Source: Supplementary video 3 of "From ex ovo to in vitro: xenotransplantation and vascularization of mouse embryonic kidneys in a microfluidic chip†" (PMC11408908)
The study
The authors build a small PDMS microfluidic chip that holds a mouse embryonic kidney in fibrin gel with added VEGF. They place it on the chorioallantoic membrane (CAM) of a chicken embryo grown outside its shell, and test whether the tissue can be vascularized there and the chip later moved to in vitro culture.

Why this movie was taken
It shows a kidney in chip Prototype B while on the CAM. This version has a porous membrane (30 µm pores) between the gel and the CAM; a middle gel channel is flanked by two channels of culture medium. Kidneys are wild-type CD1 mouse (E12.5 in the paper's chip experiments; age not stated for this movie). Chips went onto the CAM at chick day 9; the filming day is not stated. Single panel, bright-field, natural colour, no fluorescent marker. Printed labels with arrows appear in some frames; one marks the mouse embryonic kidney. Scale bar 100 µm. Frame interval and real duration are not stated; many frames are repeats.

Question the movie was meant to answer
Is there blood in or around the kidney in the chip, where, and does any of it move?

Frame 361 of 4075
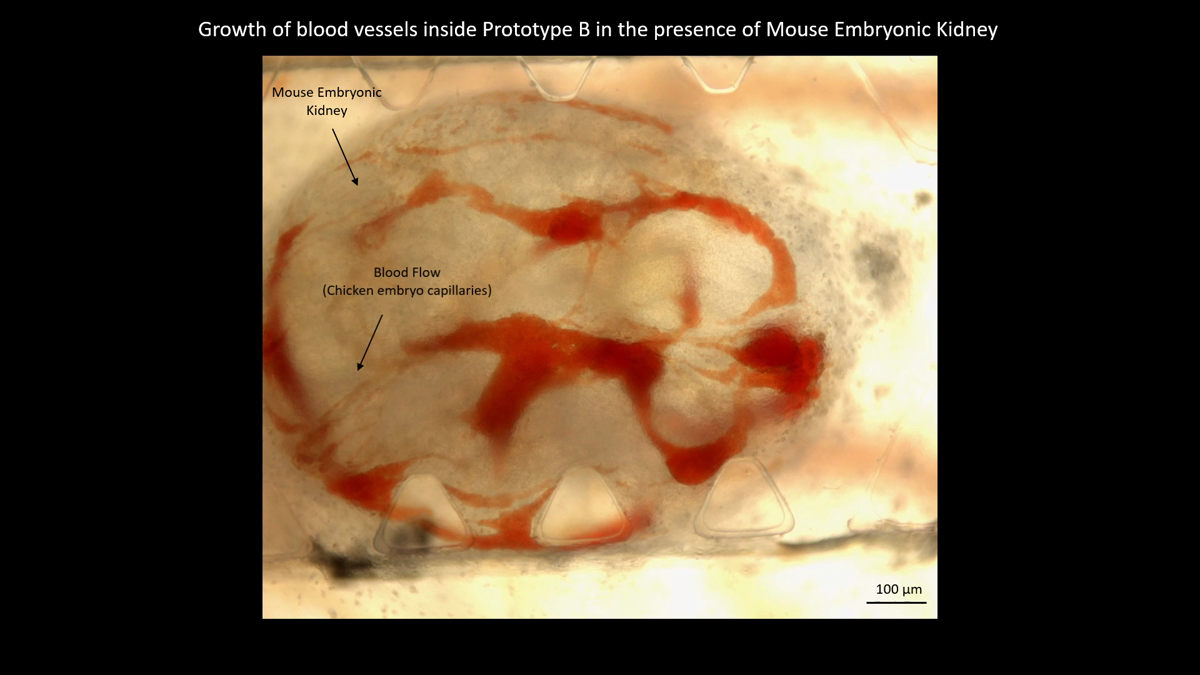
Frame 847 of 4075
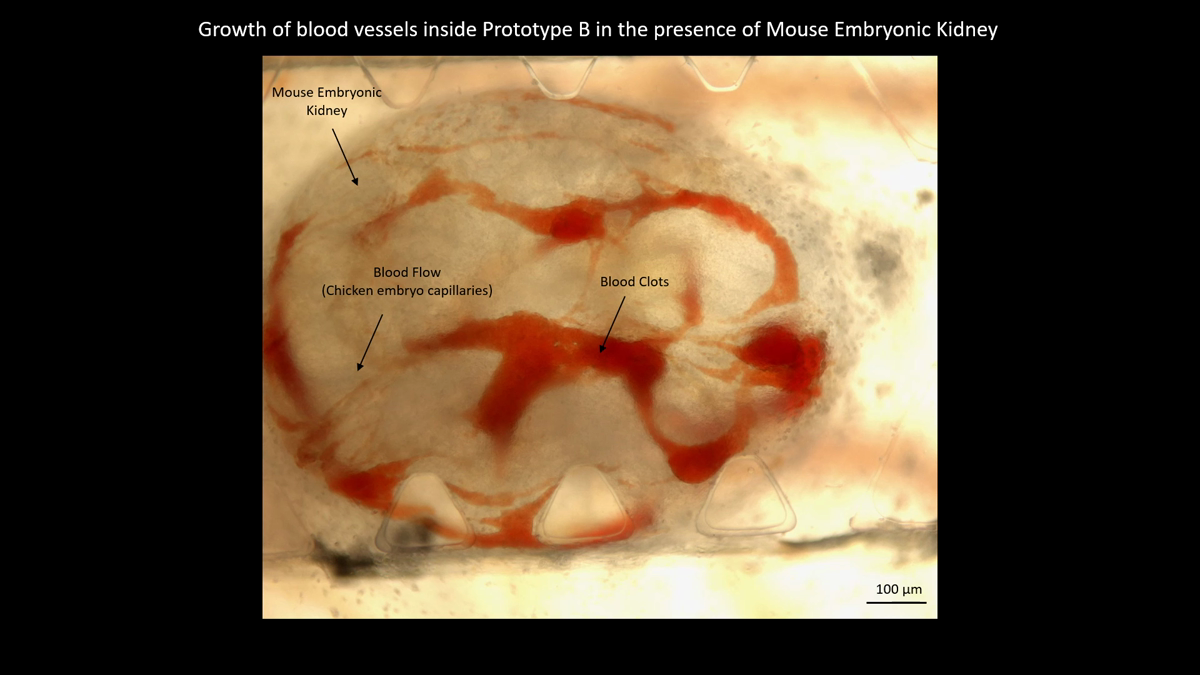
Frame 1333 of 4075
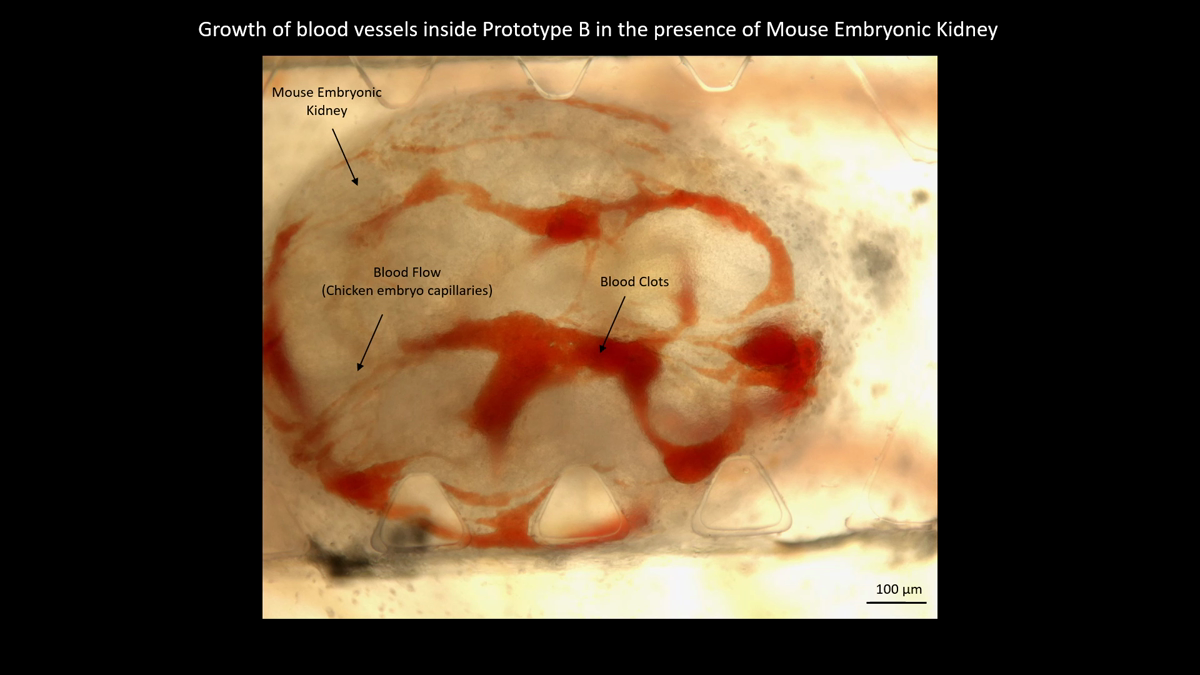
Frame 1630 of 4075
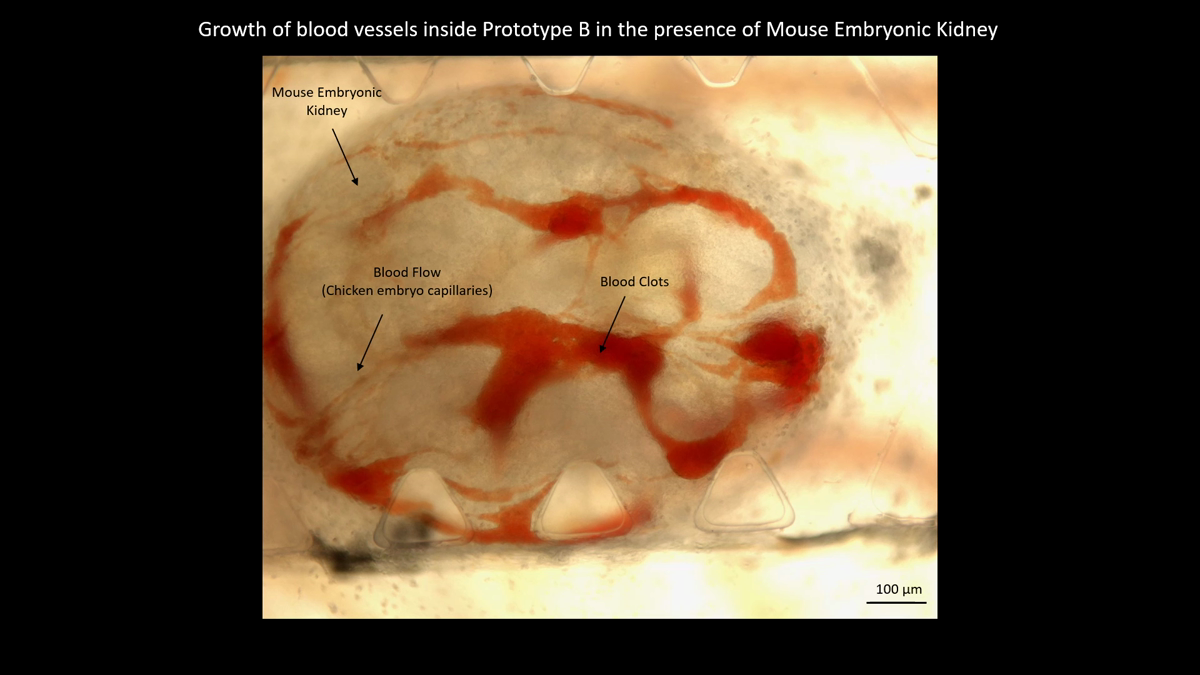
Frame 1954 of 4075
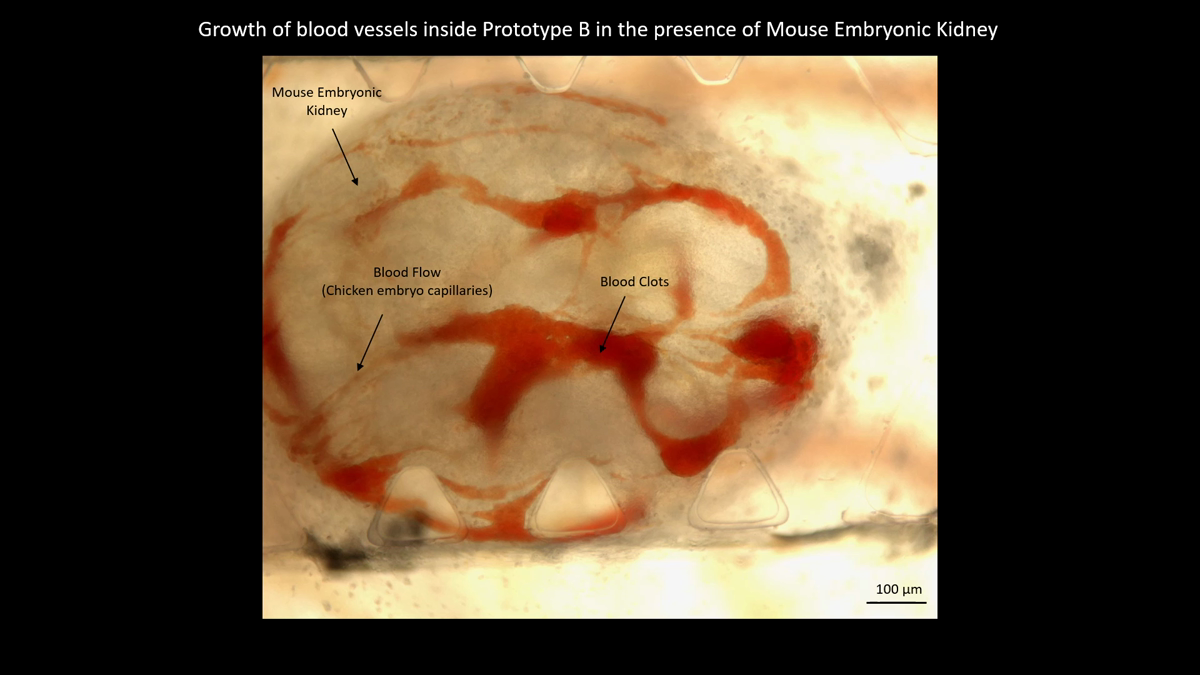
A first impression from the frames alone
Steady inflow toward a pool that shows no outflow: where do the arriving cells go?. The notes follow red cells along the labelled track toward the central blood for the whole live movie. The pool keeps its outline, pale specks and tapering limb, and does not fill. By conservation of volume, a continuous stream cannot end in a fixed, plugged space. An unseen exit is therefore needed. It could be a channel skimming the pool's edge, a capillary passing above or below it, or slow movement hidden inside dense blood. The first would mean that the 'clot' is a partly recanalized or bypassed vessel. The need for an exit is firm; its location is a guess.

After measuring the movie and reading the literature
Blood streams meet beside the clot, then vanish
In one kidney graft, moving blood cells do not visibly run into the stalled blood pool: streams from opposite sides meet at a fixed point beside its edge and are lost from view there, possibly into a vessel leaving the plane of focus.

The exit that the first reader asked about is not seen, and this single-plane film cannot show it. What can be corrected is where the cells go before they are lost from view.

After removing shared drift, a map of frame-to-frame change shows a fine network of moving capillaries, mostly distinct from the dark pools. Cells run up the labelled track toward the pool limb. A second capillary joins through a hairpin. The pool keeps its outline: area varies by less than 1%, early/late correlation 0.998.

The streams do not visibly enter the pool. Near its tip they slow to about 1.6 px per step. From the other side a third stream moves back toward the same point at about 1.1 px per step. The two oppose each other in 12 of 12 consecutive time blocks, with correlations of 0.67-0.91 against at most 0.06 after shuffling time. They meet 9-14 µm outside the pool outline in projection. Brightness at that point is steady over six blocks, so cells are not piling up. This is one junction in one kidney.

An exit is therefore required, but it need not be the pool. The simplest reading is a collecting junction whose outlet leaves the focal plane, in a chip 0.2 mm high and fed from below. That outlet is inferred. No blurred exit was found, and vessel width at the junction gives no defocus cue.

Three results limit the claim. Added to the pool limb, a real capillary signal was detected at full strength, marginally at half, and not at a quarter; hidden drainage into the limb stays possible. Delay correlation follows cells well in the left stream but weakly in the right one, and one left-to-right pair lies at the null limit (0.22 against 0.21), so slight through-flow is not ruled out. Beyond the junction 10 of 12 blocks show no motion and two are noisy. An edge channel carrying the main stream away is unlikely, because the edge stream moves toward the junction in every block. Nothing here shows the clot re-opening.

The paper reports capillary flow and blood-filled dilated vessels and labels clots in the movie. Its text and the figures viewed (1, 4-7, S1-S3) give no flow direction or junction. The other kidney movie cannot test the point. Perfused kidney tissue in chick hosts is known, and converging capillaries that leave focus are ordinary anatomy (established knowledge). The finding is a useful correction of modest interest.

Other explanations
1. The junction empties into the pool by a hidden opening and blood creeps under or through the limb. FOR: 9-14 µm away in projection; motion at or below a quarter of a capillary signal would be missed. AGAINST: no displacement in the limb and outline change under 1%; limb green drifts only 34.4 to 33.8. About 0.20.

2. A channel skimming the pool edge carries the stream onward. FOR: one delay correlation at the null limit (160 to 190, 0.22 against 0.21). AGAINST: the edge stream moves toward the junction in 12 of 12 blocks. About 0.06.

3. Blind end with cells packing and plasma leaking out. AGAINST: junction brightness steady over six blocks and streaks persist. About 0.05.

4. Aliasing or drift giving a false reversal. AGAINST: continuous slow streaks, lag-2 displacement more than double lag-1 (-1.1 and -2.8), neighbours near zero after the same correction, shuffle r 0.06. About 0.04.

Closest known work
Nearest opened: PMC11408908 (source). Same movie; reports capillary flow and blood-filled dilated vessels. Left as new: direction of flow and the meeting point beside the pool, in one kidney.

PMC9277080 (opened at keyword passages): mouse kidney explants on CAM, perfusion shown by injected antibody in fixed tissue; no live cell paths in the passages read.

PMC9391397 (opened at keyword passages): kidney organoids in chick, a perfused capillary entering and leaving a glomerular structure by electron microscopy; no stalled pool with bypass in the passages read.

PMC11066115 (opened, keywords gave no match): abstract reports CAM blood supply to human cystic kidney tissue by ultrasound.

PMC6435642 (abstract only): lung grafts with very slow flow in sinusoidal vessels and haemorrhage by day 3; same general kind.

PMC6048163 (abstract only): vessel classes from red-cell speed and direction; same kind of measurement.

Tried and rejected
Temporal SD divided by brightness made dark pools look active; that was noise over near-zero green, so lag covariance was used. Printed arrows slide in the drift-corrected frame and leave false streaks; the area under 'Blood Clots' was re-measured on kept frames 5-50, before that label, and short arrows there were not relied on. The hairpin was first taken for the exit; it is another inflow. Smoothed maps showed no defocused exit. Tracing cells point to point across the junction by delay correlation was inconclusive. Absolute speeds are not given.

